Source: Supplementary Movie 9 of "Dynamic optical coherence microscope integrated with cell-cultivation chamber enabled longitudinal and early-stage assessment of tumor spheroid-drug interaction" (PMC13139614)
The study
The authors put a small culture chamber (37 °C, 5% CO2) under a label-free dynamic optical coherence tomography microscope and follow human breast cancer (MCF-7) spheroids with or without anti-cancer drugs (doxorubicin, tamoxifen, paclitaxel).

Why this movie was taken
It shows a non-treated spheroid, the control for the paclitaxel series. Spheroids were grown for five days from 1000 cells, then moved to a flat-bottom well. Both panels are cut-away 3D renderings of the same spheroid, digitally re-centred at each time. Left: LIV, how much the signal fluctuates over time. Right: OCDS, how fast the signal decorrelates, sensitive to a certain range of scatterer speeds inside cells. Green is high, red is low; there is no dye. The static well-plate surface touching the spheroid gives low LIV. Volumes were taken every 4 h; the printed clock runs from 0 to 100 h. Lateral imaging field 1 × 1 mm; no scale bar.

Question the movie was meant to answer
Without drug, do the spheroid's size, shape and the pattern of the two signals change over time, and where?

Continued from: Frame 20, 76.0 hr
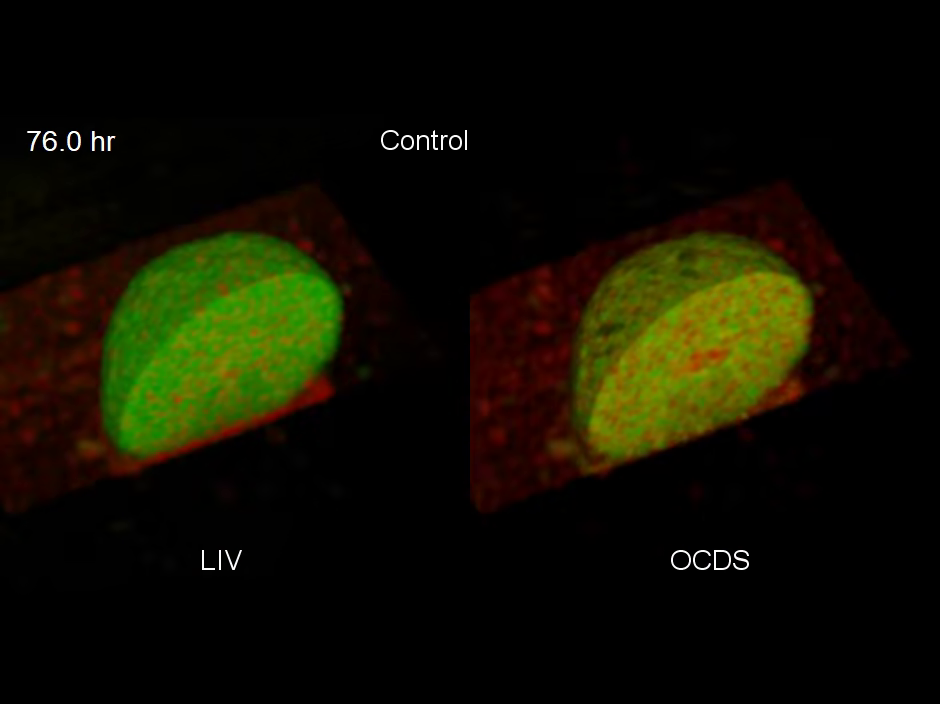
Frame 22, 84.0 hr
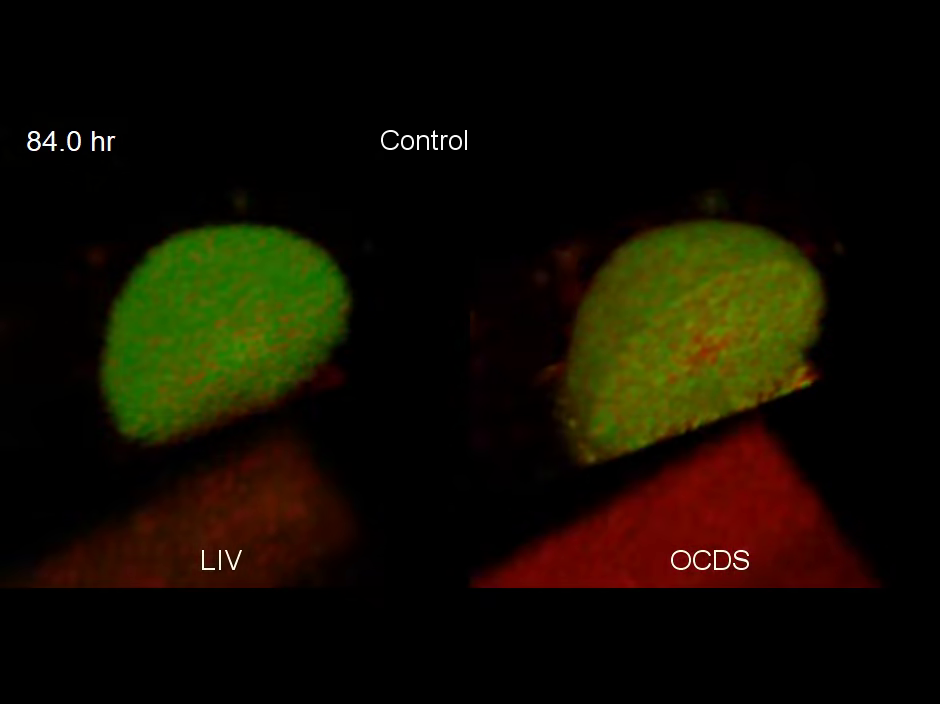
The untreated spheroid now keeps a small, distinct group of cells at its centre. The low-OCDS patch loosens and shrinks at 80 h, then is somewhat larger at 84 h than at 76 h, in the same central region. It has lasted about 12 h since 72 h and is unlikely to be momentary noise, but its extent varies too much between sections to give a rate of expansion.

LIV grains gather near the middle at 80 h and spread through the middle and lower interior at 84 h, with active signal between them. The centre is now scarcely lower in LIV than the outer cut face, so the fall in OCDS is not a loss of motion. These cells have probably changed the speed of their internal motion, perhaps under oxygen or nutrient shortage; the start of cell death remains a real alternative.

The spheroid stays compact, with almost no size change by 80 h and only a few percent extra width at 84 h, when the altered rendering makes growth uncertain. The dim OCDS surface patches are mostly gone by 80 h, making lasting surface injury unlikely. The displaced plate signal does not show detachment, and basal specks do not establish outward spreading.

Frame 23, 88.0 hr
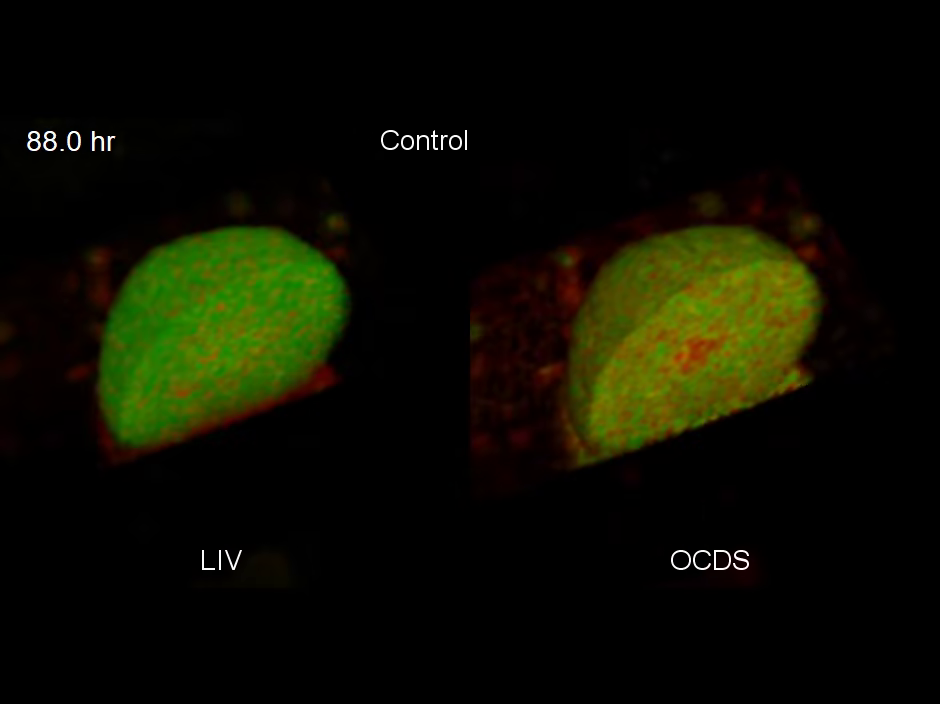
The untreated spheroid keeps its altered central cell group, now 16 h after it appeared, while overall growth is too small to measure over this interval. The low-OCDS patch stays in the same central region, looks more continuous than at 84 h and is slightly larger. Its persistence while the rendered view changes makes a chance cut less likely. One modest increase cannot separate a growing necrotic core from living cells adjusting to limited oxygen or nutrients.

LIV stays high overall, with low grains spread across the interior and a small denser group nearer the lower margin rather than at the OCDS patch. LIV at the patch is about the same as in the tissue around it. The central cells therefore still contain strongly fluctuating scatterers, and their motion is more likely too fast or too irregular for OCDS than nearly stopped.

The low-LIV strip again lines the base and ends in short feet, consistent with settled contact. Bodies around the spheroid reappear with the surrounding plane, so they do not show new shedding.

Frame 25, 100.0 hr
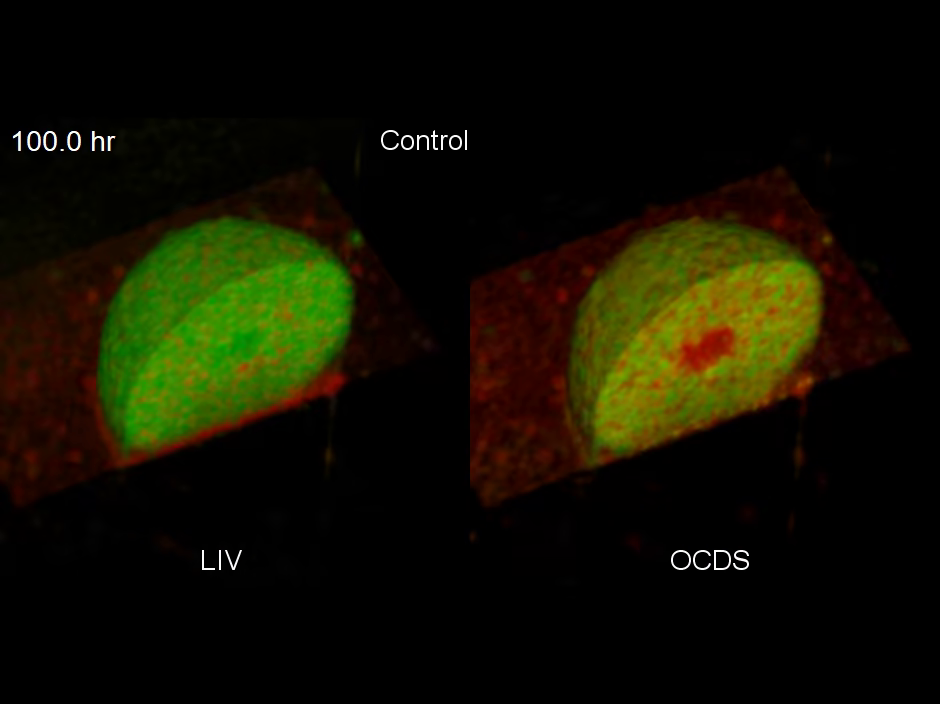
The untreated spheroid ends with an expanding central core inside active tissue. The low-OCDS patch is elongated and larger at 92 h, and by 100 h is a dense, blocklike core with a clear edge; its area has grown about two- to threefold since 88 h, far faster than the spheroid. OCDS in the surrounding cut face is also slightly lower but stays intermediate.

LIV changes the opposite way at the same place. By 92 h the centre has lost its low grains, and by 100 h it is a patch of the most uniformly high LIV on the cut face. It looks darker only because low-LIV grains are missing; its rendered brightness is no lower than nearby, so weaker scattering is not shown. In other work by this method, low OCDS with strong fluctuation marked motion too fast for the frame interval and was suspected to be necrosis in progress, cell contents flowing as membranes fail [PMC10505213]. Early necrosis under oxygen and nutrient shortage is therefore the leading guess, and I favoured adjusting cells too much; nothing here reports viability.

Width rises about 3%, and height gain is uncertain because the view has changed. The spheroid stays rounded on the plate, without visible outward spreading.

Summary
An MCF-7 spheroid is a cohesive ball of tumour cells without vessels, so its inner cells depend on oxygen and nutrients diffusing in from outside. Moving organelles and vesicles supply the contrast. At 0 h the cells were active almost throughout, apart from a small central spot low in LIV and faintly low in OCDS. The spheroid then grew through the whole movie, at first in width and height together and after about 44 h somewhat more in width, ending nearly 50% wider and about 35–40% taller. Its outline area about doubled, so volume probably rose nearly threefold. Division is the likely cause, but it was not seen directly. From 12 h to 60 h the middle was repeatedly lower in LIV than the outer cut face, as a loose cluster of grains and never a solid core. OCDS fell gradually across the cut face, most over the first 20 h and again after 64 h. A central low-OCDS patch appeared by 72–76 h and expanded to 100 h, mostly after 88 h. Over the same period the centre lost its low-LIV grains and became the highest-LIV part of the cut face.

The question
Answered for this spheroid and one cut plane. Size clearly increases (compare 0, 16, 56 and 100 h), although oblique views and re-centring make the percentages approximate. Shape changes little: it stays a compact dome on the plate, slightly wider relative to its height, without invasion or sustained spreading. Both signals change most at the centre: LIV is first mildly low there, then high; OCDS is unremarkable until about 72 h, then strongly low. The low layer beneath is plate. The movie shows where and when, but not whether core cells are hypoxic, quiescent or dying. The 96 h time point is absent.

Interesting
First, the late core is low in OCDS but uniformly high in LIV, and no dimmer than its surroundings. Earlier work found motion too fast for OCDS in spheroid centres, and suspected recent necrosis where fluctuation was large and older necrosis where it was small [PMC10505213]. A newly dying core would fit here. Two other untreated spheroids of this study end with cores low in both signals, perhaps a later stage, whereas a 0.1 µM paclitaxel spheroid ends with the same mismatch, so the mismatch by itself does not mark the absence of drug. I am confident of the mismatch, not of its cause. Faster frame rates at the core, with propidium iodide and cleaved caspase-3 on registered sections, would test it.

Second, the centre reversed in LIV, from lowest to highest, as the OCDS core formed. Quiet, poorly supplied cells may have begun to die, adding fast motion. I am fairly sure of the reversal. Continued imaging should show LIV falling again if necrosis then completes; raising oxygen should delay both steps.

Third, the core appeared only after substantial growth, then enlarged several-fold within about a day while the spheroid grew little. A diffusion threshold is possible but uncertain, because age and size rise together. Spheroids seeded at different cell numbers, imaged at several oxygen levels with whole-core volumes measured, would separate them.

